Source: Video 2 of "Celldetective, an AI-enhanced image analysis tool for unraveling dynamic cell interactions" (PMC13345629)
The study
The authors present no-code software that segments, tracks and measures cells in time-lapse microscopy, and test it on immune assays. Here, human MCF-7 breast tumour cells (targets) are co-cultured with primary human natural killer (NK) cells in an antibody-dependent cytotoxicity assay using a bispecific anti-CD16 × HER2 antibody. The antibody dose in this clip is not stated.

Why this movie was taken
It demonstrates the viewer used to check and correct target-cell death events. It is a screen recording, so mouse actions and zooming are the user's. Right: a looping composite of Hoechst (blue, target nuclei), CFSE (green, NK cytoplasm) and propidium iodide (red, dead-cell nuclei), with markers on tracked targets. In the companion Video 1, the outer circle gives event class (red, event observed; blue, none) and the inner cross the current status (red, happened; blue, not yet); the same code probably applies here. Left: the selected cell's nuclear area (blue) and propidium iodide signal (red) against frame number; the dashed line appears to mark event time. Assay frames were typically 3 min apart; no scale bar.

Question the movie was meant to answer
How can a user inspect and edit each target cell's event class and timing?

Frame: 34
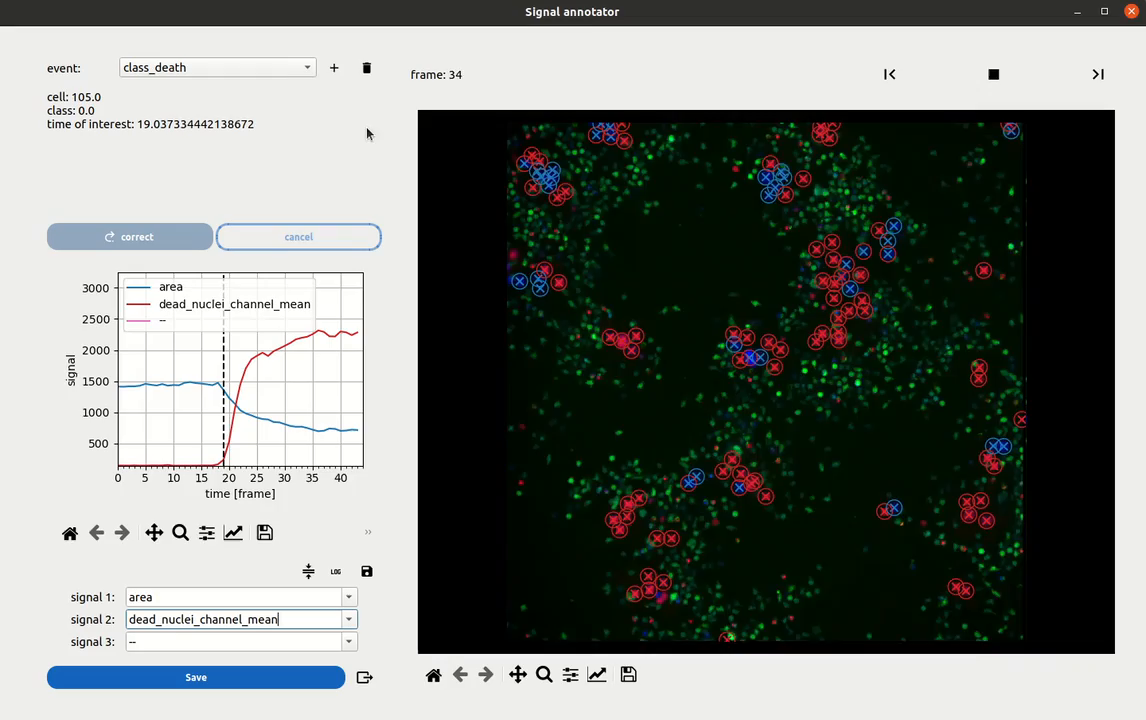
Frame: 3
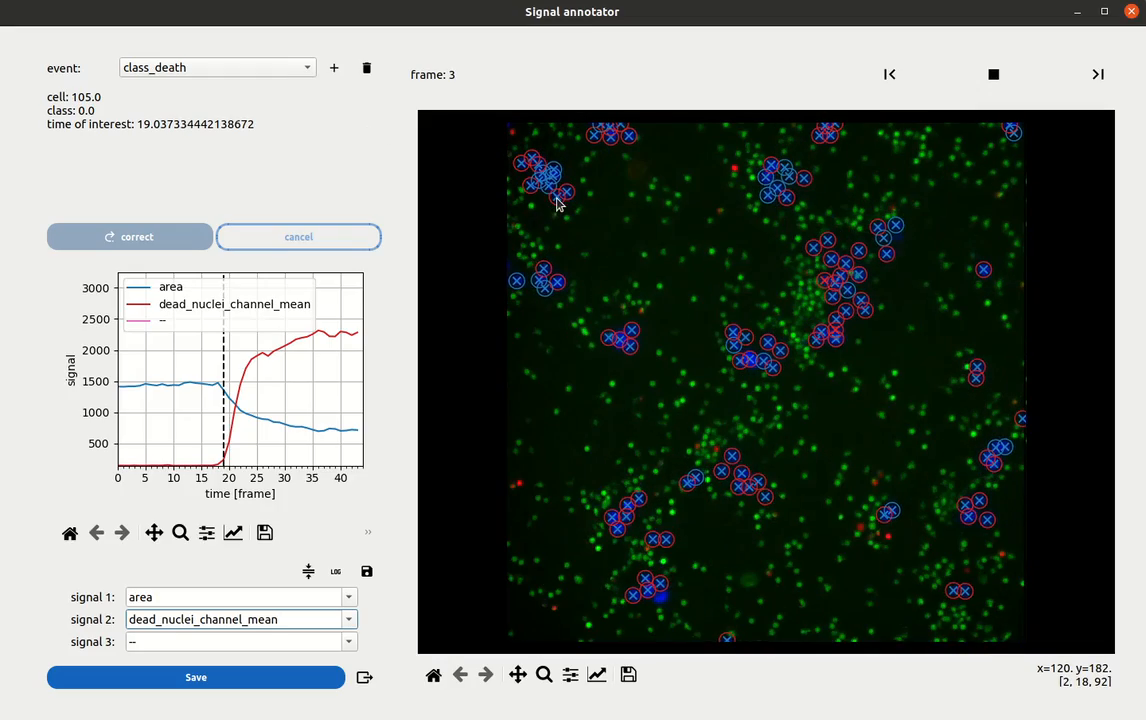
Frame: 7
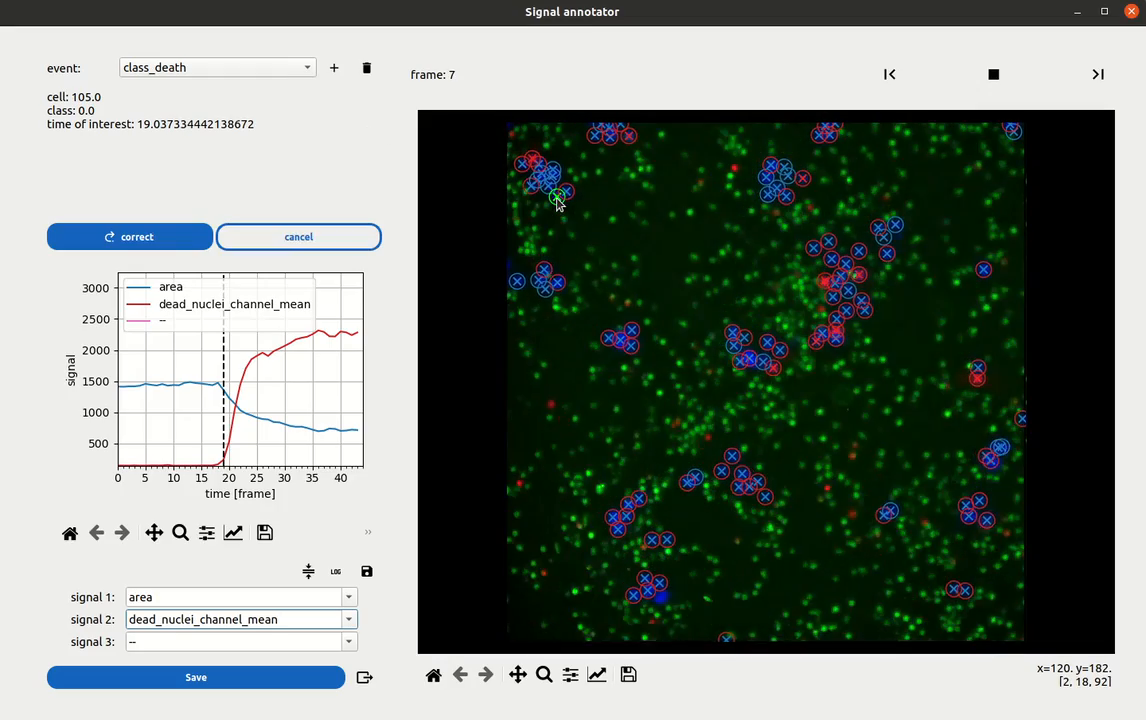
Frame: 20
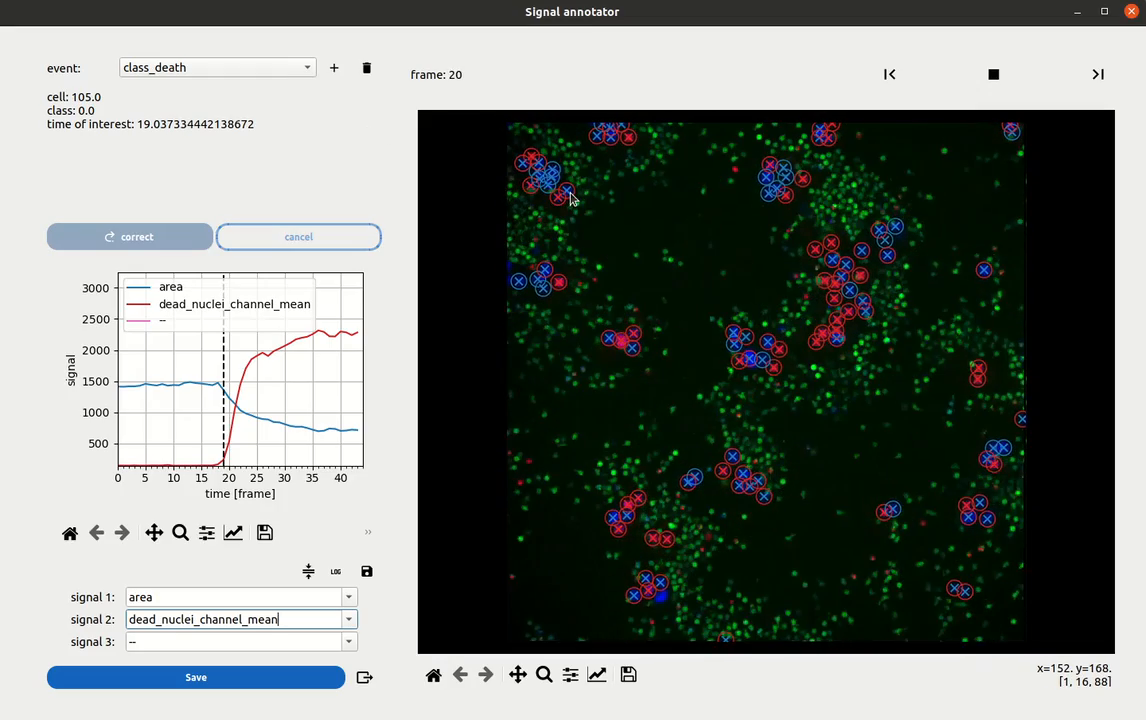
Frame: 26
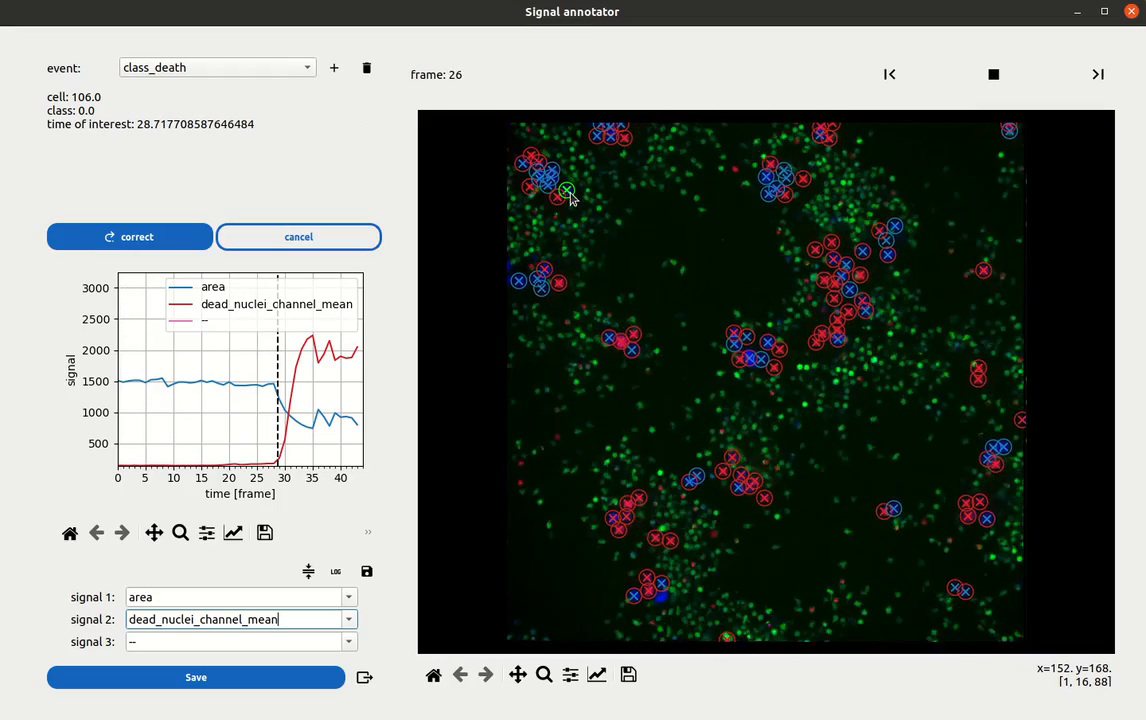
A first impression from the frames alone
Neighbouring targets die at nearly the same time, in small local bursts. Seen: two adjacent isolated targets are both scored dead by about clock frame 10. Most remaining living cells of the lower-central cluster switch by frames 24-26. The two adjacent outer targets of the largest cluster switch near frames 24-26. Over the same intervals, other clusters change little. Independent NK hits with very variable waits would usually spread these deaths out. Inference: one NK cell may kill neighbours serially, sister cells may share a susceptibility state, or damage may pass between touching targets through leaked granule contents or death signals. Local NK arrival time is the simpler alternative.

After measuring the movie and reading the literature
No clear death synchrony between neighbouring tumour cells
In this one field, only 8 of 49 neighbouring pairs of dying tumour cells died within two frames of each other, against about 6 expected by chance; the one tight burst, in a seven-cell cluster, is not clearly beyond luck.

The tests that would show a cause (following single NK cells, lineage, replicate wells) could not be run here. What can be tested is whether touching tumour cells in this one field die closer in time than chance. They do not, detectably.

Each target's cross turns from blue to red at its assigned death time. I read it for 109 targets; 85 die. Dye signal beside the cross supports 82 of the 85.

The reader's examples are partly right. In the lower-central cluster, five of seven cells switch between frames 20 and 26; the others go at about 16 and 39. The outer pair of the large cluster switches one to two frames apart. The isolated pair is about three frames apart by marker, with the second cell still alive at frame 12, although by dye threshold both turn at 14.

The generalisation fails. Of 49 neighbouring pairs in which both die, 8 fall within two frames, against about 6 expected (p 0.22). The mean gap is 10.1 frames, against 11.4 shuffled across the field (p 0.12) and 10.9 shuffled within clusters (p 0.18). Touching pairs are not significantly closer in time than distant pairs of the same cluster (p 0.25). The test usually detects injected coupling in 20% of cells, but usually misses 10%.

Some results lean the other way. The gaps are slightly short in every 16-pixel version, and one dye-onset comparison gives p 0.048 across the field (0.09 within clusters). The tight cluster gives p 0.015 alone and about 0.07 after correcting for 13 clusters; by dye onset the corrected value is 0.30.

Counting survivors makes neighbours look strongly alike, because survivors sit together. This weakens when two closely overlapping markers are dropped (p 0.066) or density is matched (p 0.18). Survival is higher where targets are crowded: 17 of 48 against 7 of 61 (35% and 11%). The paper plots that effect in Fig 3G. Targets with more NK signal nearby die earlier (rho -0.36), and the tight cluster ranks third of 13 in that signal, so shared exposure may contribute.

The other three movies show no target death timing. The figures opened do not compare neighbours' death times. Serial killing by NK cells and T cells is already known, and a 2013 paper on bursts and spatial coordination in NK killing is cited in print but could not be opened.

Seen: scattered coincidences and one borderline burst. Untested: serial killing, sister effects and spreading damage.

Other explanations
1. Shared NK exposure at cluster J. For: J ranks third of 13 clusters in nearby NK signal at frames 10-20; more NK signal goes with earlier death (rho -0.36). Against: clusters L and E have more and show no such burst. Green cover is crude (CFSE brightness, focus), and NK-matched shuffles gave p 0.18, no better or worse than the plain test. About 35% as a contributor to J; untested as cause.

2. One NK cell killing neighbours in series. For: known for NK cells and for T cells on neighbouring targets. Against: no significant excess of short gaps. NK cells were not tracked, so this is untested cell by cell. About 10% for the named examples.

3. Sister-cell susceptibility. For: targets were cultured overnight, so some pairs may be sisters. Against: 3 of 6 two-cell islands have one survivor (one, G, is cut by the image edge). Lineage untested. About 5%.

4. Death signals or leaked granule contents. For: none specific. Against: one very close pair dies 25 frames apart (H22 at 2.5, H23 at 27.5). Not directly tested. About 3%.

5. Survivors sitting together. Counting non-dying cells gave neighbour p 0.001-0.006 at 12-16 px, from 13 survivor-survivor pairs against 4.0 expected (p 0.004 even within clusters). Dropping two closely overlapping markers in cluster B leaves 6 against 3.1 (p 0.066; p 0.18 with density strata). Dropping B entirely leaves 6 against 2.5 (p 0.028; 0.17 within clusters). So some survivor clustering may be real; it is not death synchrony, and density may explain it.

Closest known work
PMC8410835 (opened, passages): nearest opened. One T cell serially kills several neighbouring targets where T cells are sparse. Differs: T cells, no antibody bridge; no neighbour-gap shuffle seen in the passages read.
PMC1828617 (opened, opening part): an IL-2-activated NK cell kills about four targets in series; rituximab raises the frequency. Differs: no neighbour timing in the part read.
PMC5216932 (opened, passages): primary NK cells kill adherent targets at variable speed. It cites Choi and Mitchison 2013, 'Imaging burst kinetics and spatial coordination during serial killing by single natural killer cells', the closest title; that paper could not be opened.
PMC13345629 (source, opened): same assay; density and survival, not neighbour synchrony.
PMC11639682 (not opened, abstract opening): ferroptotic death waves over long distances.
PMC6848270 (not opened, abstract opening): TRAIL resistance described as nonheritable.
Left as new: nothing positive; only a single-field null test of neighbour death gaps.

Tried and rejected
Automatic ring and cross detection failed; markers were hand-placed and locally refined. Clock 0 was dropped because its crosses still mostly show the end of the previous loop. The significant result with survivors included was rejected as synchrony because it comes from survivor pairs. Leaving out J (p 0.11 field, 0.14 cluster) or edge and uncertain cells (42 pairs, p 0.16) changed nothing. My first statement that J has no more NK signal than other clusters was too strong: it ranks third of 13. NK contact tracking was not attempted.

